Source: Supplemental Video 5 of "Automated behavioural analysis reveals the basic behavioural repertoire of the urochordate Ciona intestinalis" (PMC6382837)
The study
The authors film free-swimming larvae of the tunicate Ciona intestinalis, track them automatically and use unsupervised clustering to sort their movement into numbered behavioural modes.

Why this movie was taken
It is an example recording with the computed modes drawn over it, so that the labels can be compared with the movement. One larva is tracked in a round agarose arena (10 mm diameter, 3 mm high) under infrared light. Age, rearing temperature and any treatment are not stated. Blue text gives the current mode number and name; numbers rise approximately with speed of movement. "NA" probably means no mode could be assigned. Dots mark larva positions in the 50 frames used to calculate the mode: the video legend says red is the 25 before the current time-point and green the 25 after. The tracked point is mostly the head. Five-minute recordings were made at 30 frames/s; this clip's playback speed is not stated. No clock or scale bar.

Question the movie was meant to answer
How does the larva move over time, and which behavioural mode is assigned at each moment?

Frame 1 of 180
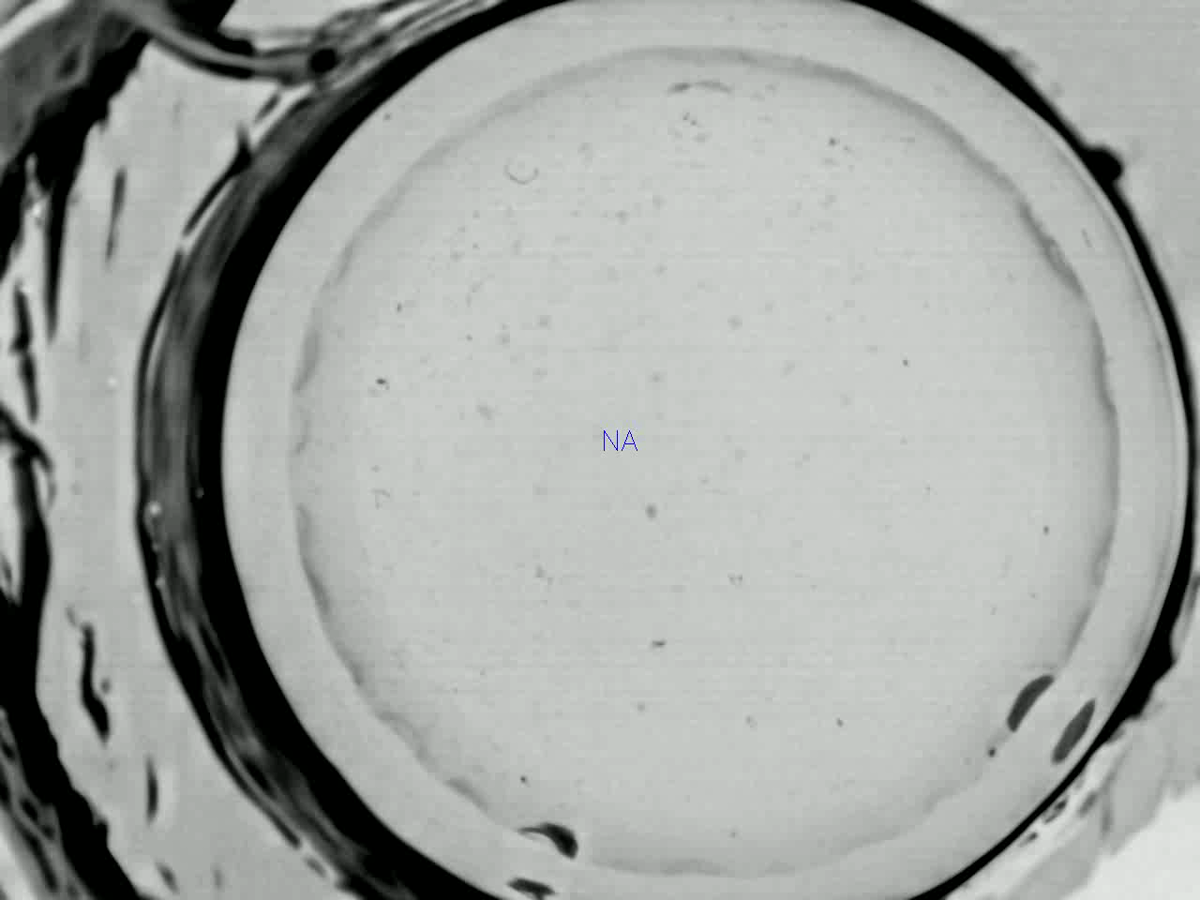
The system is a single swimming Ciona larva, roughly a millimetre long, with a trunk ("head") and a thin muscular tail. From other work, a notochord stiffens the tail, and bands of electrically coupled muscle cells along each side bend it. Cholinergic motor neurons in the motor ganglion drive these muscles, while glycinergic inhibition between the two sides keeps them contracting in strict alternation (PMC2822779). The pigmented ocellus and otolith in the brain report light and gravity, and sensory neurons in the anterior papillae help detect a place to settle. The larva does not feed, so it lives on yolk while it disperses and finds a site for metamorphosis. Infrared light should barely excite its photoreceptors, so the movement recorded is probably close to spontaneous. The experiment asks how this small nervous system divides swimming into bouts, turns and rests, and whether those match the computed modes.

The larva can already be made out about half a millimetre inside the arena wall: its dark trunk points along the wall, and the thin tail behind it bows slightly toward the wall. A bent tail suggests contracting muscle, but one frame cannot show movement. No track dots are plotted on it, and the label is "NA", probably because 25 preceding frames are lacking, so the label should not be read as rest.

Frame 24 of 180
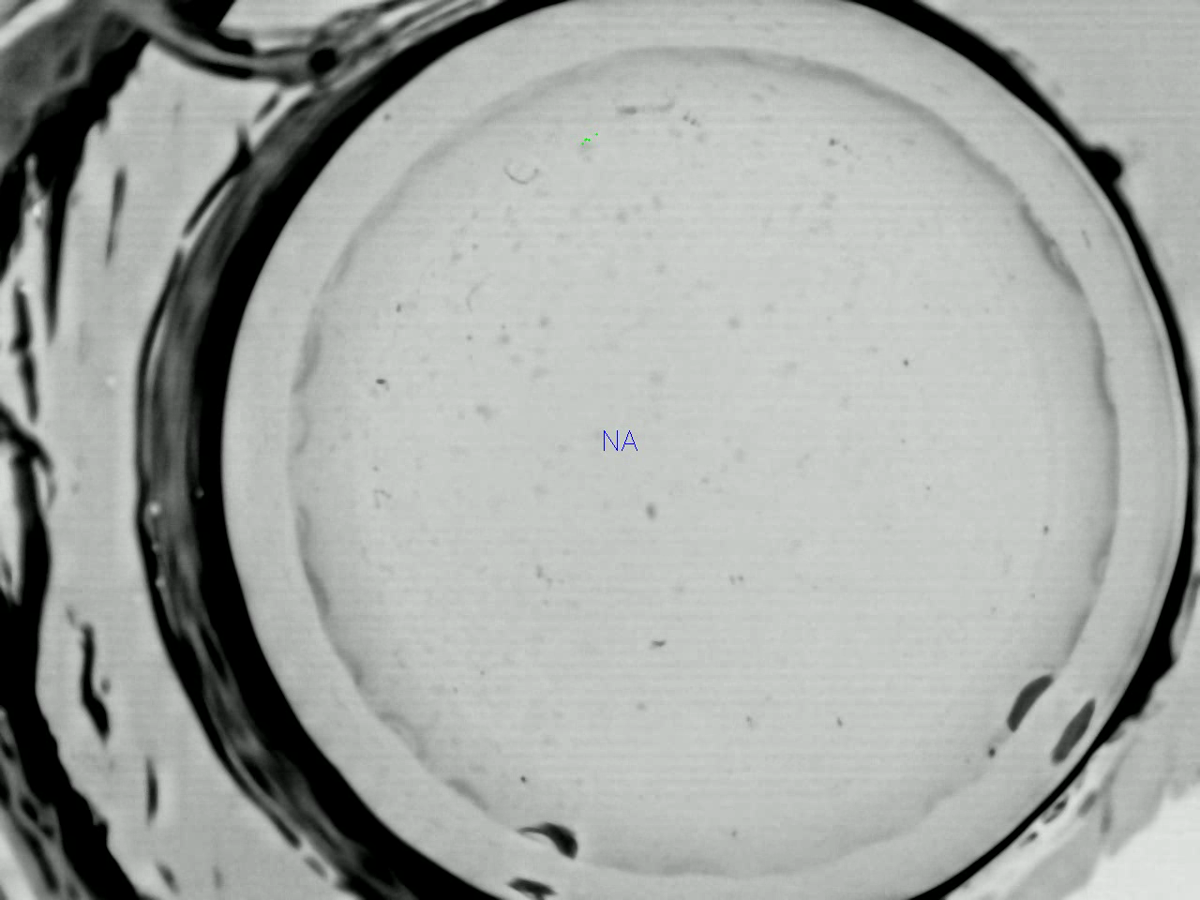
The larva is swimming actively, throwing its tail from side to side and advancing about two-thirds of a millimetre along the arena wall and slightly inward, which is close to 0.9 mm/s if the clip keeps 30 frames/s. Its small dark trunk leads. The tail arches toward the wall, then toward the arena centre, and back again, at least seven reversals in these 23 frames, while nearby specks stay put. Both tail muscle bands must therefore be contracting in turn, rather than the body being carried passively.

This is the pattern expected from motor ganglion drive with crossed inhibition. In other work, Ciona tails beat at roughly 10-40 Hz, and intact tethered larvae at about 12 Hz on each side (PMC2822779). At 30 frames/s many reversals can be missed, so the count is a lower limit and not a beat rate.

The first few "after" dots lie about half a millimetre ahead of the trunk. They are only the nearest end of a tracked path that has just come within 25 frames, so their small spread does not forecast slow progress. The mode remains "NA" while the larva swims, so it clearly does not mean rest.

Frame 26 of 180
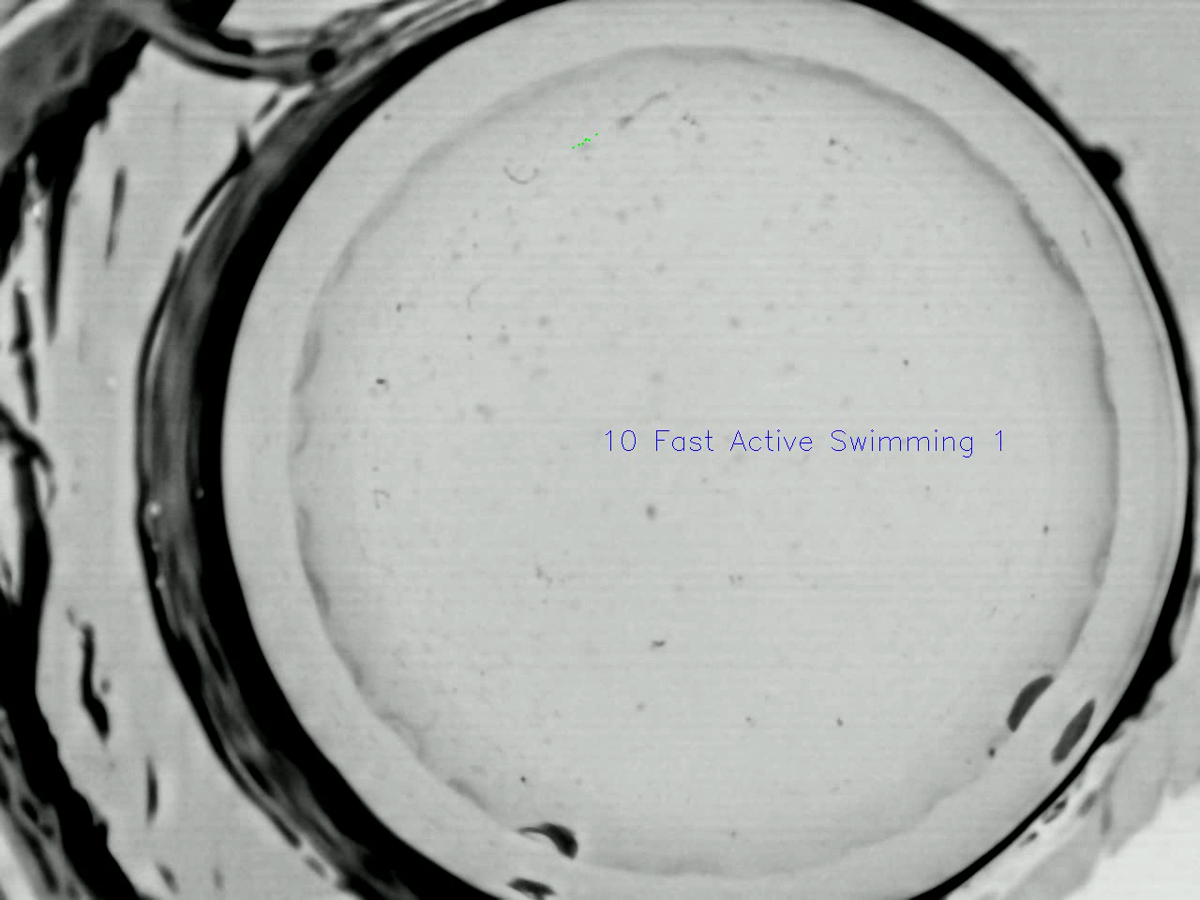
The larva reverses its tail bend within a single frame, so one muscle band must let go as the other takes over in about 33 ms. Its tail starts with the bulge toward the arena centre and the tip hooked toward the wall, then arches strongly with the bulge toward the wall, and finally opens into a nearly straight, slightly sinuous line. The trunk tilts as the tail swings, probably recoiling, so some head movement here is wobble rather than travel. Three postures agree with alternation but cannot give a beat rate.

The first mode, "Fast Active Swimming 1", appears as soon as 25 earlier frames exist, which fits the view that "NA" meant missing history. No "before" dots are plotted yet, though, so the larva's earlier positions seem not to have been tracked, and the label may rest mainly on what comes next. It does not mark a sudden acceleration, since the larva was already swimming at this pace. The "after" row grows because more of the coming path has entered the 25-frame window.

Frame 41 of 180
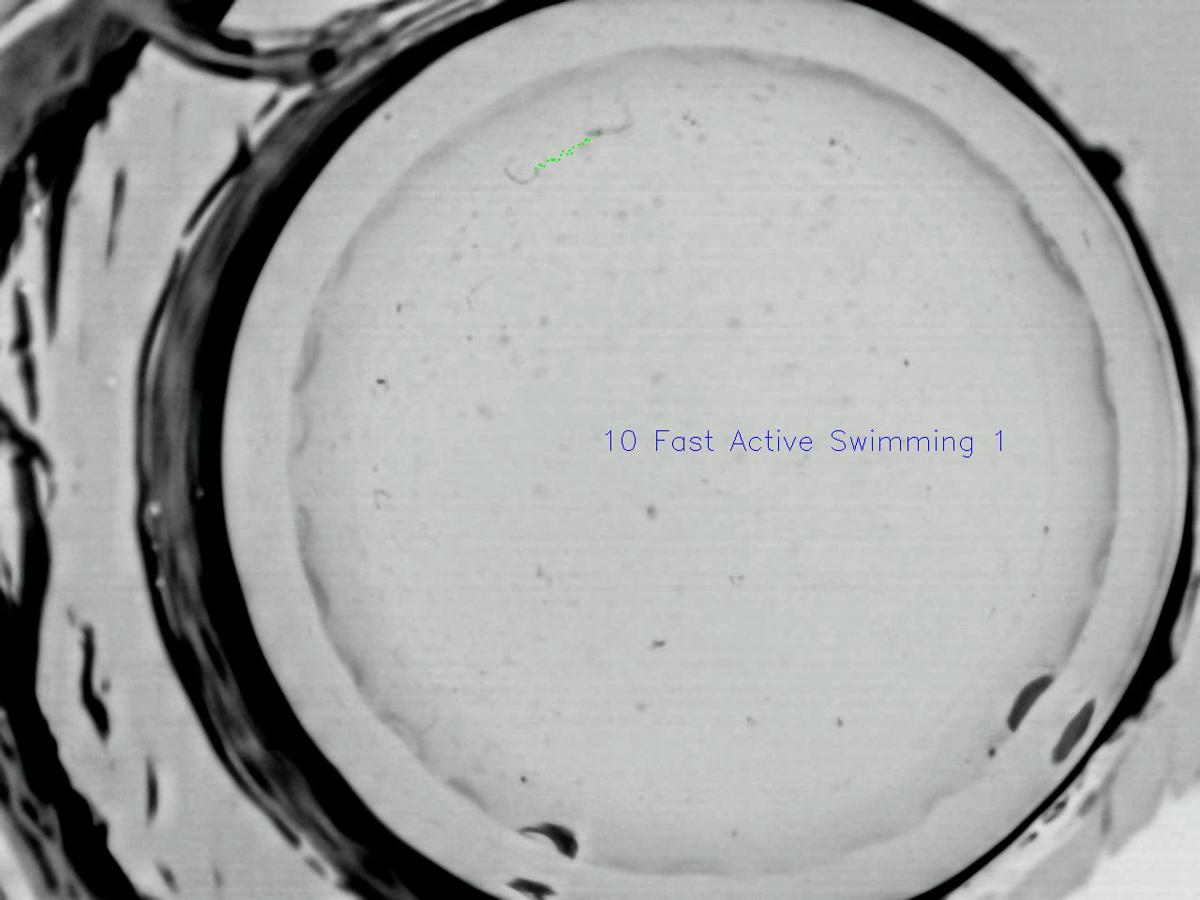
The larva keeps swimming steadily away from the wall, trunk first, gaining roughly half a body length. Most of the gain seems to come late in the interval, while the tail bends repeatedly. The tail starts almost straight, later arches with its convex side toward the wall, and finally hooks with its tip curled back toward the wall. These opposite bends strengthen the case that both muscle bands are active, probably in turn through crossed inhibition in the motor ganglion, although the beat is still undersampled.

The trunk has reached the place where the "after" dots began earlier, so those dots did forecast its path. The new dots zigzag slightly about a nearly straight line, as expected if the head recoils from each tail stroke while left and right thrust stay about balanced. The longer row suggests more travel ahead, but does not by itself show acceleration. The mode stays "Fast Active Swimming 1", consistent with one continuing bout.

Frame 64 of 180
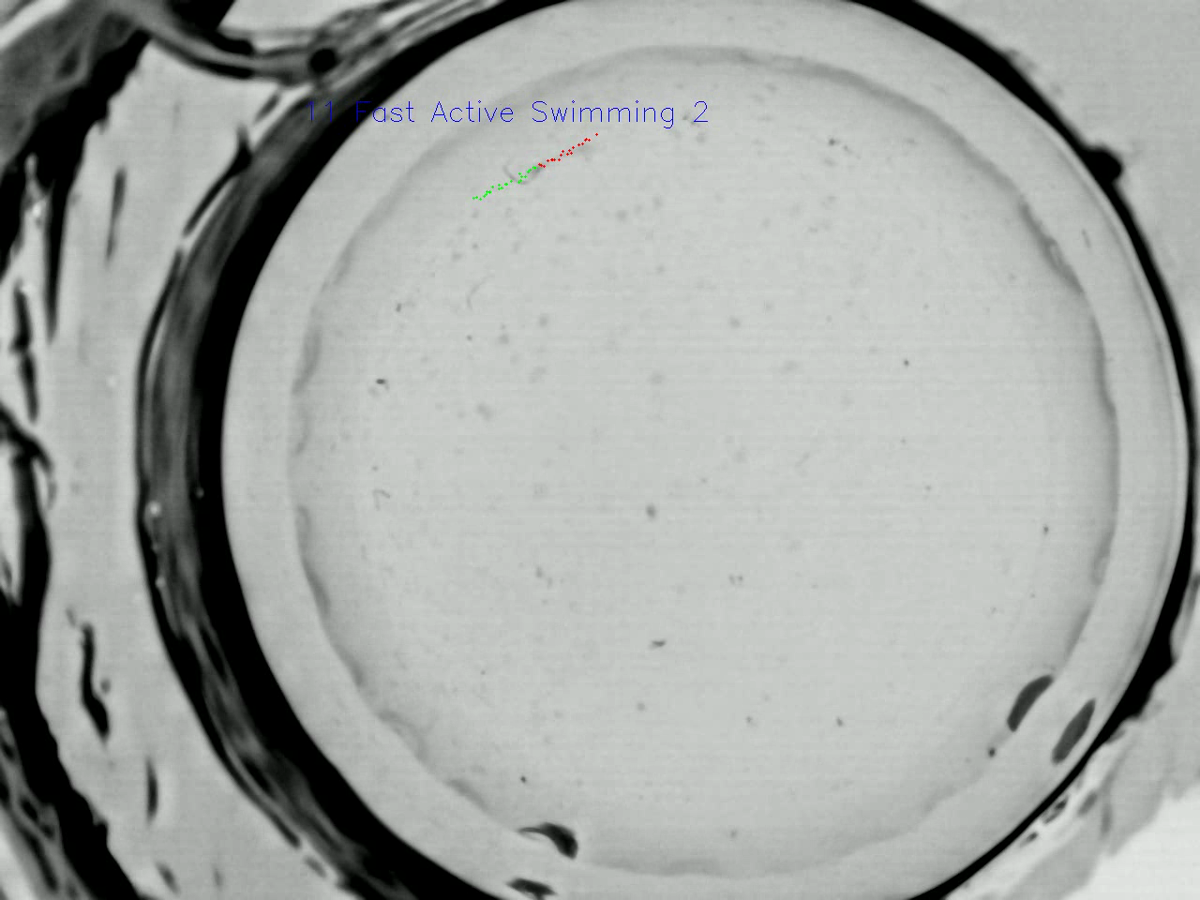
The larva sustains one bout of straight swimming, travelling nearly a body length at a fairly even pace. It reaches the end of the earlier forecast track after about 23 frames, close to the 25 plotted, so the clip probably keeps every recorded frame; using the arena for scale, its net speed is roughly 1 mm/s. The tail drives this with repeated strokes to both sides: it bulges toward the wall, then toward the arena centre, then back, sometimes reversing within one or two frames, with about nine reversals readable in under 0.8 s. Such even progress with two-sided bending suggests that the motor ganglion is driving both muscle bands about equally, although the true beat is probably faster than the frames can follow.

The label flips between Fast Active Swimming 1 and 2 while past and future tracks have similar headings and the strokes look alike. The larva is probably near the boundary between two neighbouring modes, not switching motor programmes.

Its straight course takes it slightly farther from the curving wall, to about 0.9 mm inside it. The past dots appear only during this interval, so plotted tracking began near its start; the first mode label was assigned without any plotted past positions.

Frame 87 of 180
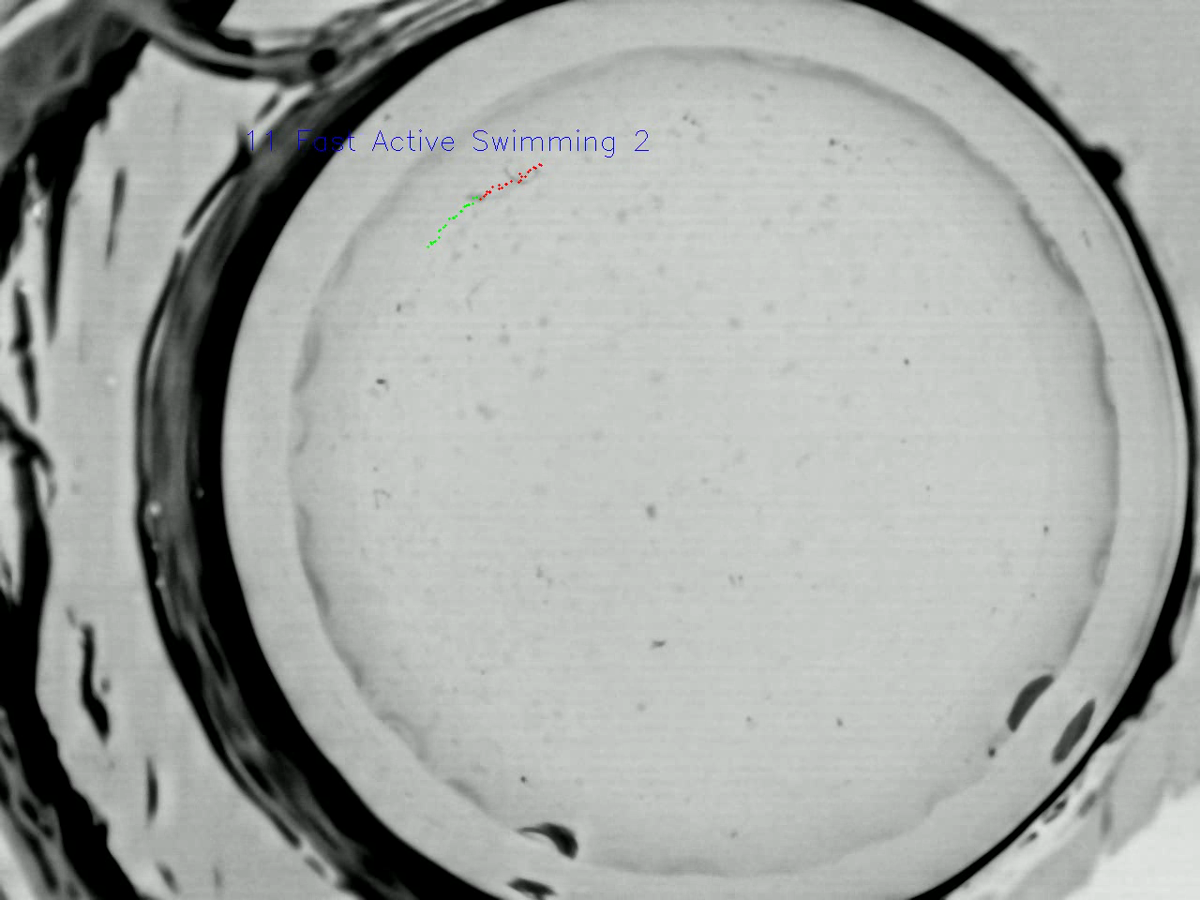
The larva keeps the same swimming bout going, covering nearly another body length at an even pace, still near 1 mm/s. Both tail muscle bands are still contracting: the tail bulges strongly toward the wall, then toward the arena centre with the tip hooked toward the wall, then toward the wall again, and the trunk swings the opposite way with each stroke as it recoils. Sustained rhythmic drive from the motor ganglion is the likely cause, since a millimetre-scale body loses speed to viscous drag almost as soon as thrust stops. Between the strong bends the tail often looks almost straight, probably because the frames catch it mid-stroke.

Its past track is nearly straight, but the upcoming positions bend gently, by about 15 degrees, so that its course roughly follows the curve of the wall without touching it. A slight left-right bias in tail thrust could cause this, as could water flow near the wall. One shallow curve cannot show that the larva senses the wall.

The mode stays Fast Active Swimming 2, fitting the unchanged pace. The curve is probably too mild to count as a separate turning behaviour.

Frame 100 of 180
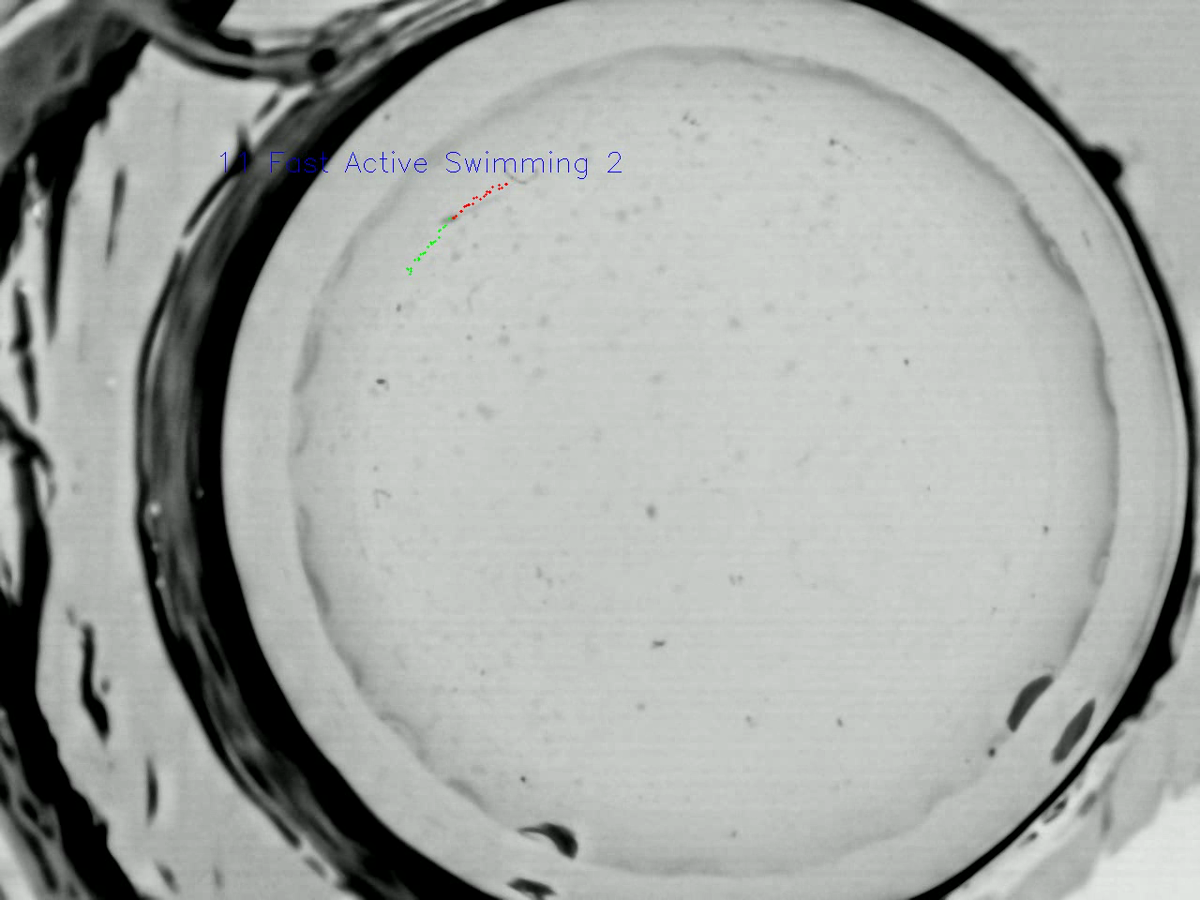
The larva keeps its tail motor running at an unchanged pace, covering a bit under half a body length in 13 frames, still about 1 mm/s, and it now enters the gentle bend forecast earlier. The tail bulges toward the wall, toward the arena centre, and toward the wall again, so both muscle bands are pulling through the turn. The trunk has begun to swing onto the new heading while staying roughly 0.7-0.8 mm inside the wall, so the course curves without a break in forward travel. A small left-right imbalance in tail muscle force, or flow near the wall, could bend the path this gradually. The gap is compatible with wall following but does not show that the larva senses the wall. The strokes are sampled too sparsely to tell which side pulls harder.

The forward track offers a hint of change: its far end advances steadily at first, then almost stops over the last four frames, its final dots bunching together. The larva may therefore slow or pause about 25 frames from now, although a brief recoil of the head could also bunch the dots. Fast Active Swimming 2 persists, as expected for a label that averages over mostly steady travel.

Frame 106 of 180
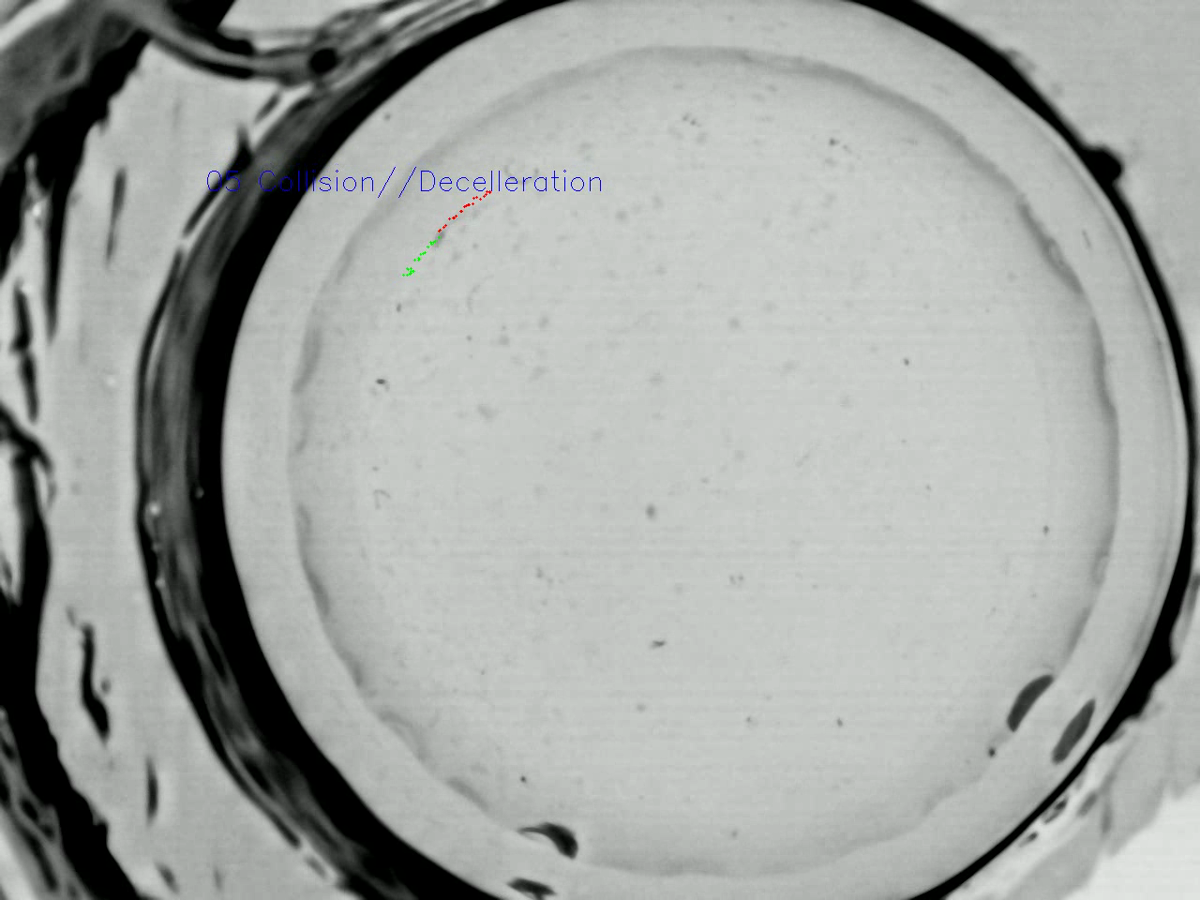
The larva is still swimming at full pace with its tail beating to both sides, so its motor drive continues even though its mode has changed. The tail arches strongly toward the wall, flips toward the arena centre within two frames, and swings back, while the trunk advances about 0.2 mm in six frames, still roughly 1 mm/s, along the bend and about 0.7 mm from the wall. Midway, the label switches to "Collision//Deceleration" without any visible slowing or contact. The classifier is therefore probably responding to the upcoming track, which is now shorter than the past one.

As the larva approaches, the far end of that track stays fixed while more dots pile onto it. This weakens my alternative of a brief head recoil and favours a real stop some 15 frames away. The stopping point is also well inside the wall, so a side-wall collision is unlikely, although contact with the floor or water surface cannot be seen from above. My guess is that the motor ganglion will end this bout, and viscous drag would then halt so small a body almost at once.

